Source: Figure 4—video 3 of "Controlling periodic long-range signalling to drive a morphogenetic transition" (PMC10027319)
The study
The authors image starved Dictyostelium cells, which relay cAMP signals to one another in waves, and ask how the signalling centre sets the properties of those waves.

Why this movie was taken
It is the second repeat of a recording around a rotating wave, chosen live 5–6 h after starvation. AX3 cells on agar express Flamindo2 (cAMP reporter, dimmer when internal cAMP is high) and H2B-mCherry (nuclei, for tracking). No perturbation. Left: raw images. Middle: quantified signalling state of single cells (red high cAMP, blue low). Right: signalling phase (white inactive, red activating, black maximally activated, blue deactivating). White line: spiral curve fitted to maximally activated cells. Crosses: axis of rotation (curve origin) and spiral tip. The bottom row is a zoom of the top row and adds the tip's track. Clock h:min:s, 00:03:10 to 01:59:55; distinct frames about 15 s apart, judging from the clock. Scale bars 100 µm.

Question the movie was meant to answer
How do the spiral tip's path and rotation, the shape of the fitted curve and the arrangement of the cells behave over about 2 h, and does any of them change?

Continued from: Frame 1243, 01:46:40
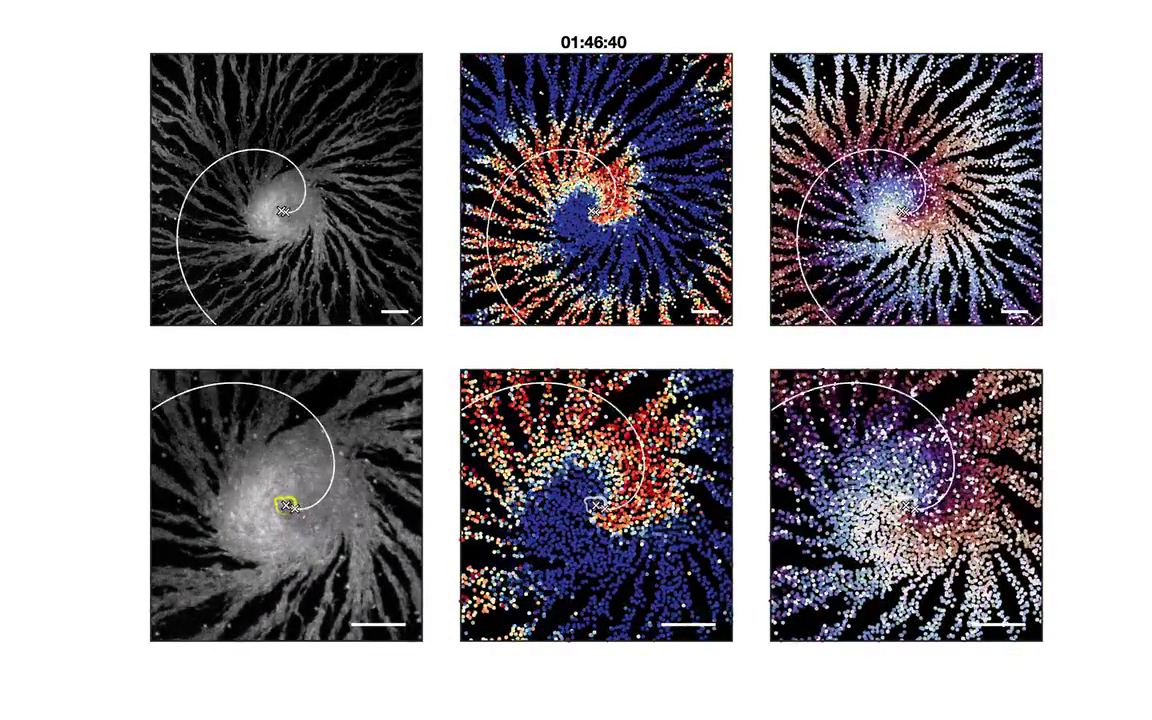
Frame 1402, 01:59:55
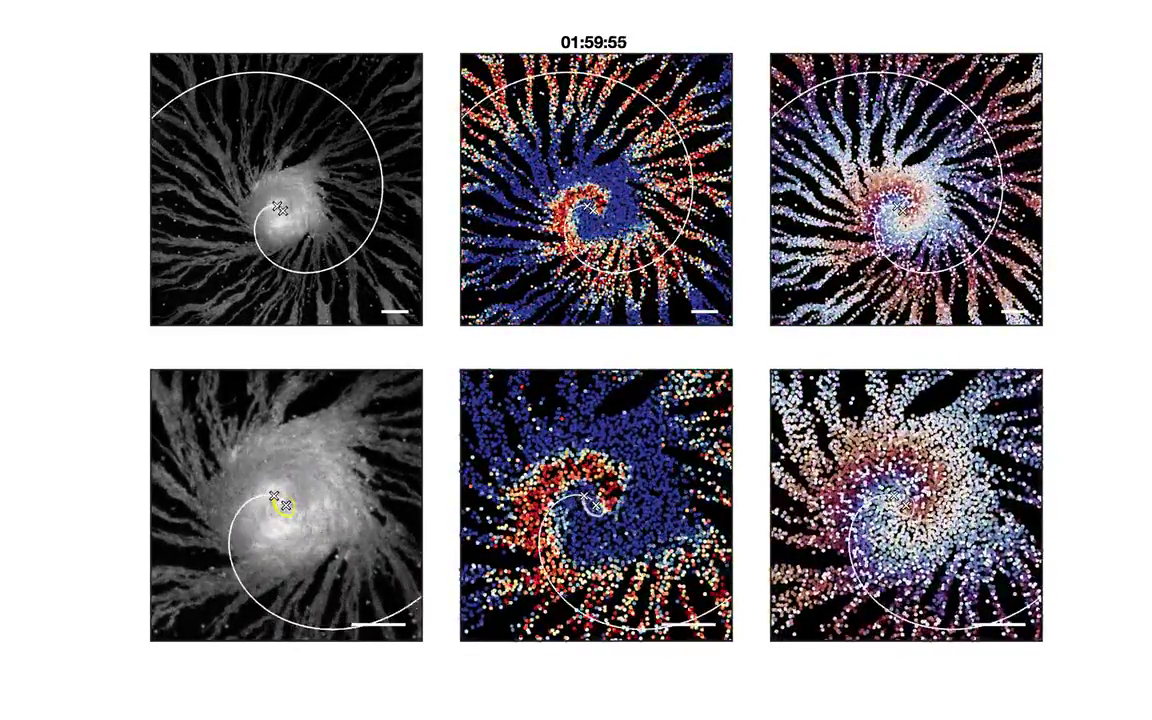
The aggregate keeps packing cells into its centre, and after a long plateau the cAMP wave inside it has quickened and wound up again. Within about 90 µm of the axis cells now fire roughly every 3.5 min, while those beyond about 130 µm still fire every 3.7–3.8 min. Over the last ten minutes or so the inner arm has therefore run about 50° ahead of the outer arm, and high-cAMP cells now curl in almost to the axis. The fitted curve keeps nearly its old shape and lags behind them. Its tip, 25–30 µm out on a track still about 40 µm across, thus no longer marks the wave's free end well, so it cannot show whether the core has stopped shrinking.

The collar has filled into a dense, mound-like mass whose centre stays bright throughout the cycle, suggesting cells pile up there, not just a Flamindo2 swing. Streams have thinned slightly as they drain into it. About 100 µm out, the front has slowed to roughly 65 µm/min from about 95, perhaps because cells in the crowded mass are re-excited before full recovery.

Over two hours, the core contracted, the arm wound up and rotation quickened, starting before visible aggregation. Wave periods also fall during aggregation in other work, to 2–3 min in late stages (PMC6478855). Steady pulses probably suffice to keep gathering cells by chemotaxis.

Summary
Starved cells relay cAMP pulses to their neighbours. Behind a wave's free end, cells are probably still refractory, so the wave pivots there and re-excites the same population without any visible pacemaker. At 00:03–00:07 the cells were evenly scattered. The tip circled irregularly, 75–90 µm from the axis, in about 5.3 min per turn, while the front advanced about 250 µm/min by recruitment. By 00:25 the core had contracted to 60–70 µm and turns took 4.8 min, before any obvious rearrangement. Cells gathered in curved bands 40–80 µm from the axis by 00:46 (4.3–4.4 min), in chains and a one-sided crescent by 01:07 (4.05 min), and in branched streams entering a nearly closed ring by 01:26. Repeated chemotaxis toward each front probably drove this gathering. From 01:26 to about 01:50 the period stayed near 3.7 min, although the core shrank further to about 20 µm. By 01:59 the hole had filled into a mound-like mass, inside which the wave had quickened again to about 3.5 min and wound up ahead of the outer arm.

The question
All the features change. The tip path shrinks from a wide, kinked loop to one about 40 µm across (00:06:10, 00:25:10, 01:26:25, 01:46:40). Rotation quickens from about 5.3 to 3.7 min, plateaus for some 25 min, then quickens near the centre only. The fitted curve winds up from a gentle arc to a spiral: between 80 and 370 µm from the axis the wave's lag grows from about 35° to 170° by 01:46, and to about 230° at the end, when the fit lags behind the inner arm. Cells pass from a uniform field through ring and streams to a filled mass. The movie answers this descriptive question clearly. It answers cause only partly: tightening precedes visible ring formation, but excitability is unmeasured and nothing is perturbed. Another movie of the same study (Figure 9—video 1) helps: with an agarose block holding the tip's loop at 100 µm or more, rotation still quickens from about 5 to 3.5 min and the arm still winds up. Core contraction is therefore not needed for either.

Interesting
1. The tip slows about threefold, from roughly 100 to 30 µm/min (loop length over period), although turns quicken. The front 300–370 µm out also slows, from about 300 to 180 µm/min. Sharp curvature may slow the tip, while more frequent pulses meeting less recovered cells may slow the whole wave. I am fairly sure of the slowing, not the cause. Test: slow phosphodiesterase or receptor de-adaptation and measure period, front speed and core separately.

2. Neighbouring streams signal in register across wide gaps (01:26, 01:59). cAMP probably diffuses between them, though each stream could simply conduct independently from the centre. Moderately sure. Test: cut one stream, or apply phosphodiesterase locally in a gap.

3. In the last ten minutes the high-cAMP band about 100 µm from the axis narrows from roughly 180 to 100 µm and runs ahead of the fitted crest. Cells there still stay high for about 1.4–1.6 min per cycle, much as at 00:25, so slower relay through the packed mass explains the narrowing better than briefer pulses. The quicker inner rhythm may come from crowding or from developmental change in the central cells. The narrowing is clear, its cause uncertain. Test: follow the mound longer to see whether the faster rhythm spreads into the streams, and compare recovery times of central and stream cells.

